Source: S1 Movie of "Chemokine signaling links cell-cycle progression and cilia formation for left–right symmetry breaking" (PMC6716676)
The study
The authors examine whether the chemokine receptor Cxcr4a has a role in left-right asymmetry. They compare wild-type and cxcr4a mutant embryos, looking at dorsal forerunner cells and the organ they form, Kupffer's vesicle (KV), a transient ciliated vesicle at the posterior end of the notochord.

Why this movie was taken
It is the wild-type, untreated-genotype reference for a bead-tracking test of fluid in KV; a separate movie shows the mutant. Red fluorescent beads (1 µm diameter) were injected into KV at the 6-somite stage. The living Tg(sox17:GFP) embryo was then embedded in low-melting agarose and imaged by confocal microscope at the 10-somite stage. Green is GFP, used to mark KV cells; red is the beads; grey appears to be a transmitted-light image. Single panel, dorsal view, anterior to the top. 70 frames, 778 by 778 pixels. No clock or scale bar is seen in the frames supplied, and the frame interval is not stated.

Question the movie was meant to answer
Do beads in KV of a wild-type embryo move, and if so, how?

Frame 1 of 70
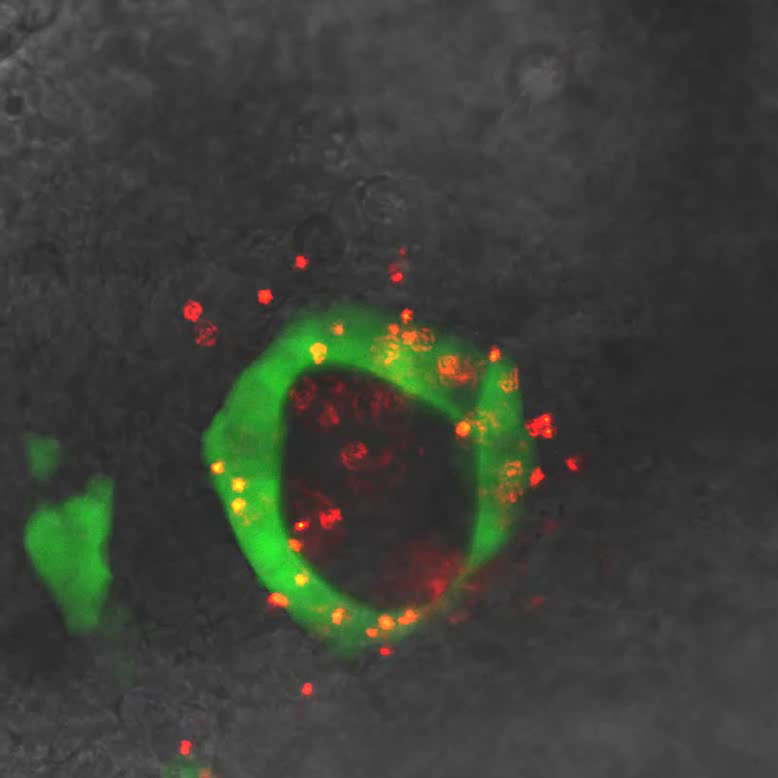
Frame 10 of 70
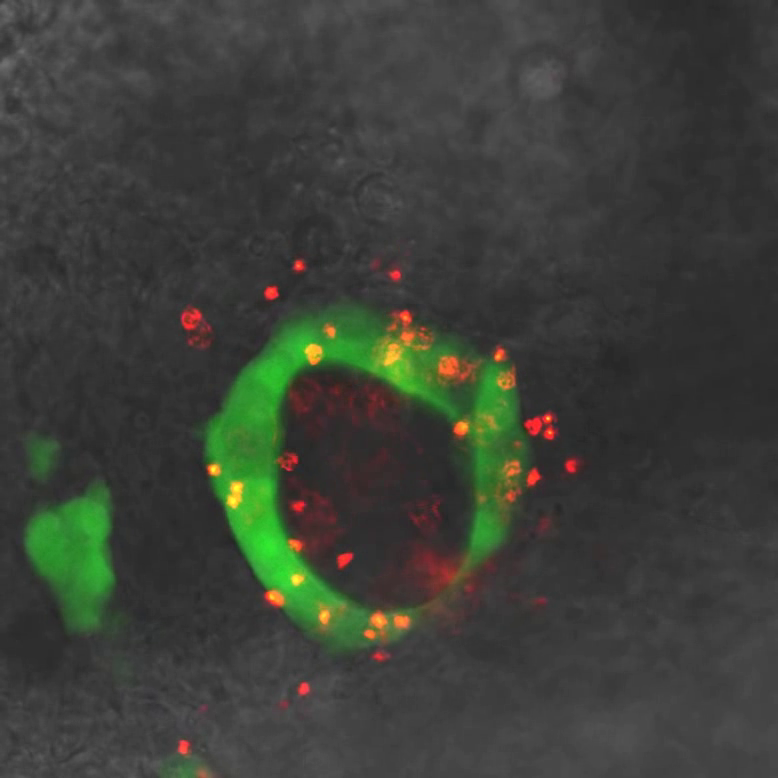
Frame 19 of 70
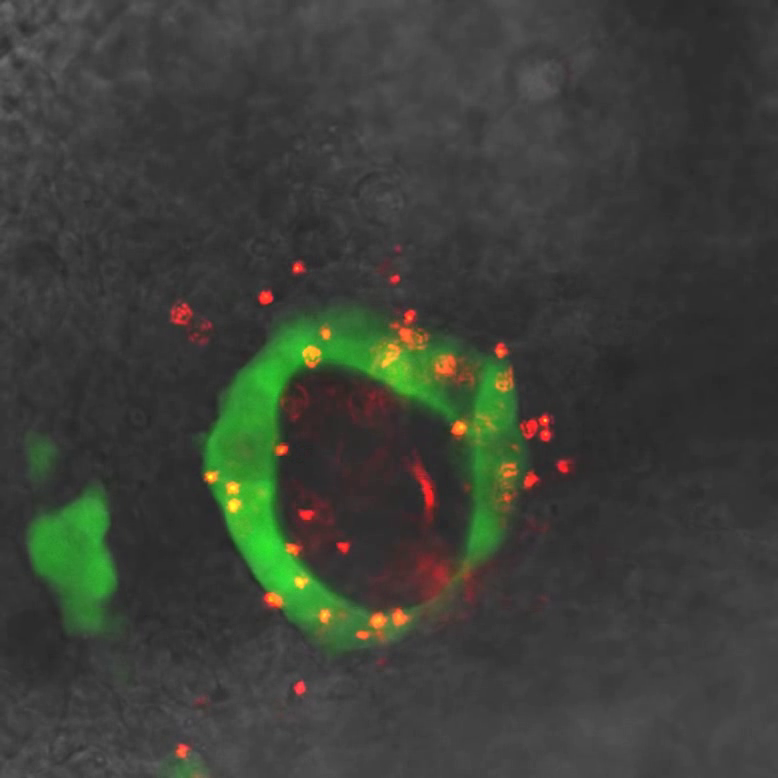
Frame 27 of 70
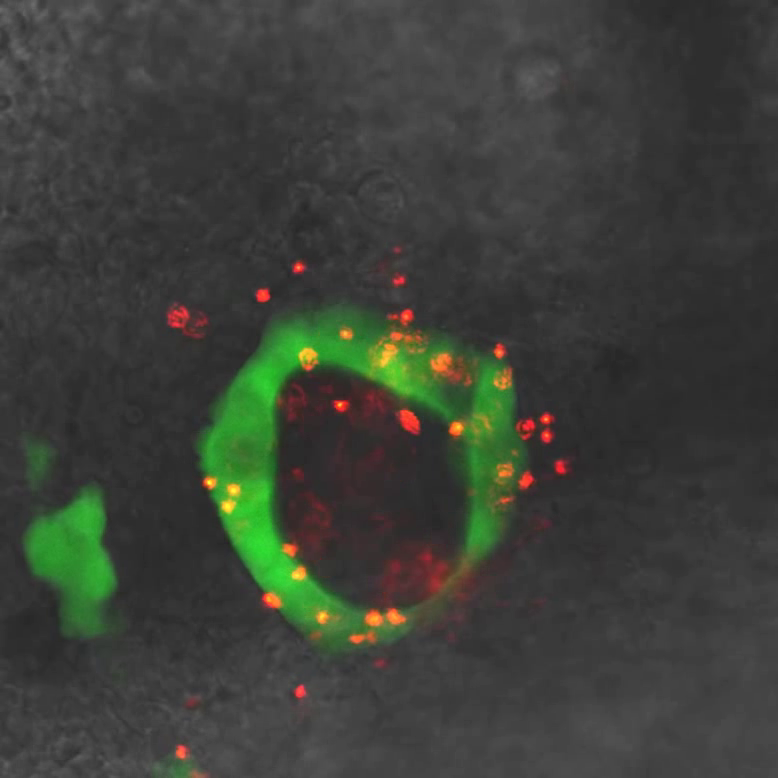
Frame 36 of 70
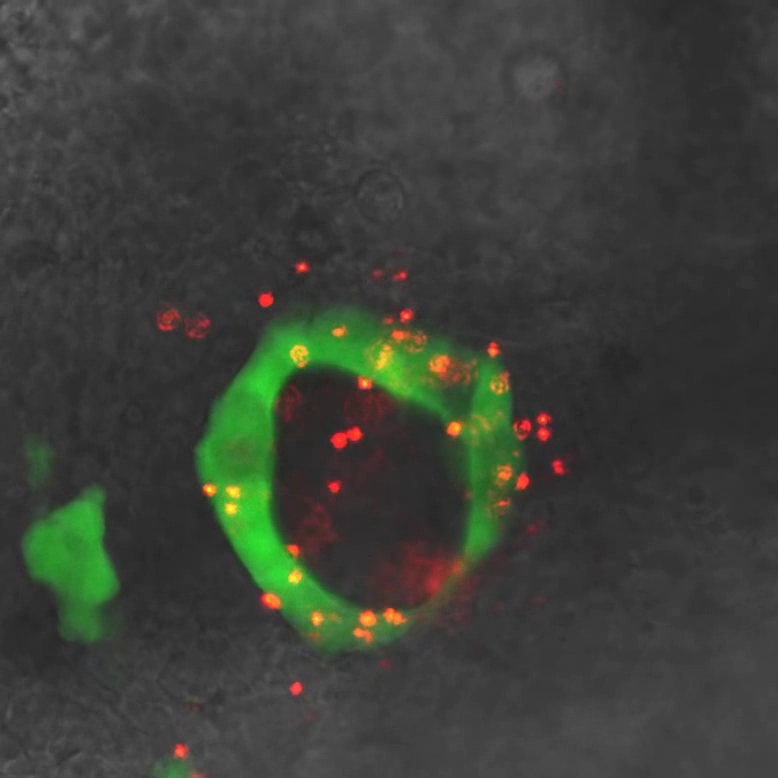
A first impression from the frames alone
Bead shapes may hold a hidden clock that can separate the 150° and 210° readings, and so the direction. The notes report that moving beads are about 1.35 times as long as wide on the right and about 0.8 on the left. If a line scan causes this, stretch = 1/(1 - v/vs) with the sweep and 1/(1 + v/vs) against it. Both values then give nearly the same bead speed, about a quarter of the sweep speed, as one vortex should. A quarter of the image height is roughly the arc swept by about 150° at a typical bead radius of about 35 to 40 panel pixels. A 210° turn would predict stronger distortion, about 1.5 to 1.6 on the right. This mildly favours the shorter, counterclockwise turn, independently of published flow direction. It assumes that the sweep fills the frame interval, the field is uncropped and the radius is right; about 30% idle time would cancel the preference. There is also a tension: a sweep from anterior to posterior would make the right-side stretch mean clockwise flow, so counterclockwise needs the opposite sweep or a reoriented image.

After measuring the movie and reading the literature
Scanning warps moving beads but hides rotation direction
In one fish embryo, beads circling in the left-right organ look squashed on the left and tend to look taller on the right, most likely because the microscope draws each image line by line, but this distortion cannot say which way the fluid turns.

The tests that would decide this cannot be run: no raw scan metadata, and no second embryo with moving beads. Everything below concerns one wild-type embryo.

Free beads in Kupffer's vesicle change shape with position. Beside the left wall, 38 of 45 bead images are squashed relative to stationary beads. Beside the right wall the effect is weaker: 9 of 16 are taller, with a few long curved streaks. Median height/width is 0.81 on the left and 1.14 on the right, so the reader's 0.8 holds and 1.35 is high. The trend across x is strong (Spearman 0.43, p=2e-8), and 20 stationary beads show no significant trend.

The reader's cause is likely right. A confocal image is drawn line by line, so a bead moving with the sweep is drawn long and one moving against it short. Motion blur could lengthen beads but not squash the left ones. A second sign agrees: beads lean sideways by an amount that depends on y (Spearman -0.46, p=1e-9), clear at the bottom (34 of 38) and weak at the top (21 of 34). Stretch varying with x and lean with y, of the same sign, is what rotation under a vertical sweep gives. The sign holds in five of five bead selections. A sideways sweep does not fit. Shuffled positions give much smaller slopes and simulated beads return their input.

Choosing 150 over 210 degrees, and so the direction, fails. Rotation per full-height sweep comes out at 110 degrees (84-136) with my first filter, but at 92 to 149 with others. The two slopes disagree; an elliptical lumen might explain this, but I could not measure the lumen automatically, and the ratio reverses for big beads. If the sweep fills the frame interval, 210 is disfavoured. With 30-50% idle time, cropping or dropped frames it fits, and the Methods passage gives no scan settings. The step itself peaks near 150-160 degrees counterclockwise, equal to 200-210 clockwise, but longer lags do not follow one speed.

The reader's tension is real: counterclockwise needs an upward sweep in the displayed picture, clockwise a downward one. I could not read the sweep direction. Published work reports anticlockwise flow, so a rotated display is the likely answer, on that prior alone.

S2 has nearly immobile beads and is not a replicate. Fig 2G shows tracks, not shapes. The stretch formula is published for blood cells. This is an ordinary scanning artefact carrying a rough flow signal, useful as a warning for similar movies and of low biological interest.

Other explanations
1. Motion blur (4%): lengthens beads along the path on both sides. Against: 38 of 45 left beads are compressed. It may add to the streaks.
2. Field-dependent optics (3%): stationary beads would show it; no significant trend in 20, though the stretch slope has the same sign at about one thirteenth the size.
3. Doublets, focus rings, compression (3% as sole cause): clearly add noise and may explain why slopes depend on bead size, but not two orthogonal trends of the same sign.
Direction, given the scan cause: 4. about 150 deg counterclockwise with upward sweep in the displayed image (for example a picture rotated by 180 deg): about 80%, resting on published KV flow, not on shape. 5. about 210 deg clockwise, or mirrored display, with downward sweep: about 15%. 6. More than one turn between frames, for example frames dropped for the movie: about 5% (inference).

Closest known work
Nearest: PMC6610068 (opened; Chaigneau 2019). Same equation, D_app = D x Vscan/(Vscan - V): larger along the scan, smaller against it. Differs: red blood cells, fast scan axis, known settings. What is left as new is only the use on bead shape and shear in a KV vortex in a published movie.
PMC9022085 (opened): models line-scan velocity algorithms; not 2D bead shape.
PMC4980428 (opened): KV mid-plane flow anticlockwise seen from dorsal, about 9 um/s anterior, 6 um/s posterior; no scan distortion.
PMC5608511 (opened): KV flow from native particles; no bead deformation in the passages read.
PMC13289718 (not opened): correction of rolling-shutter distortion. PMC1955438 (not opened): laser-scanning velocimetry of zebrafish blood.
No paper measuring KV rotation from raster-distorted beads appeared in 6 searches.

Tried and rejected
Sweep direction from row brightness and jitter of stationary beads: inconclusive. Raw step histogram: no clear mode without a shuffled null, as beads cluster on the left. Slope of step against vertical displacement: negative for all three assumed centres (-0.002, -0.0065, -0.0035), but the no-slope fit is nearly as good for the first (Z 5.8 vs 6.3), so weak; it also gives rotation relative to sweep speed, not frame interval, so it cannot remove aliasing alone. Stripes about 4 px apart in one bead (frame 11): 1 bead, not general, dropped. Sideways sweep: null. Automatic lumen segmentation: failed by leaking, so the elliptical-flow idea is not tested.

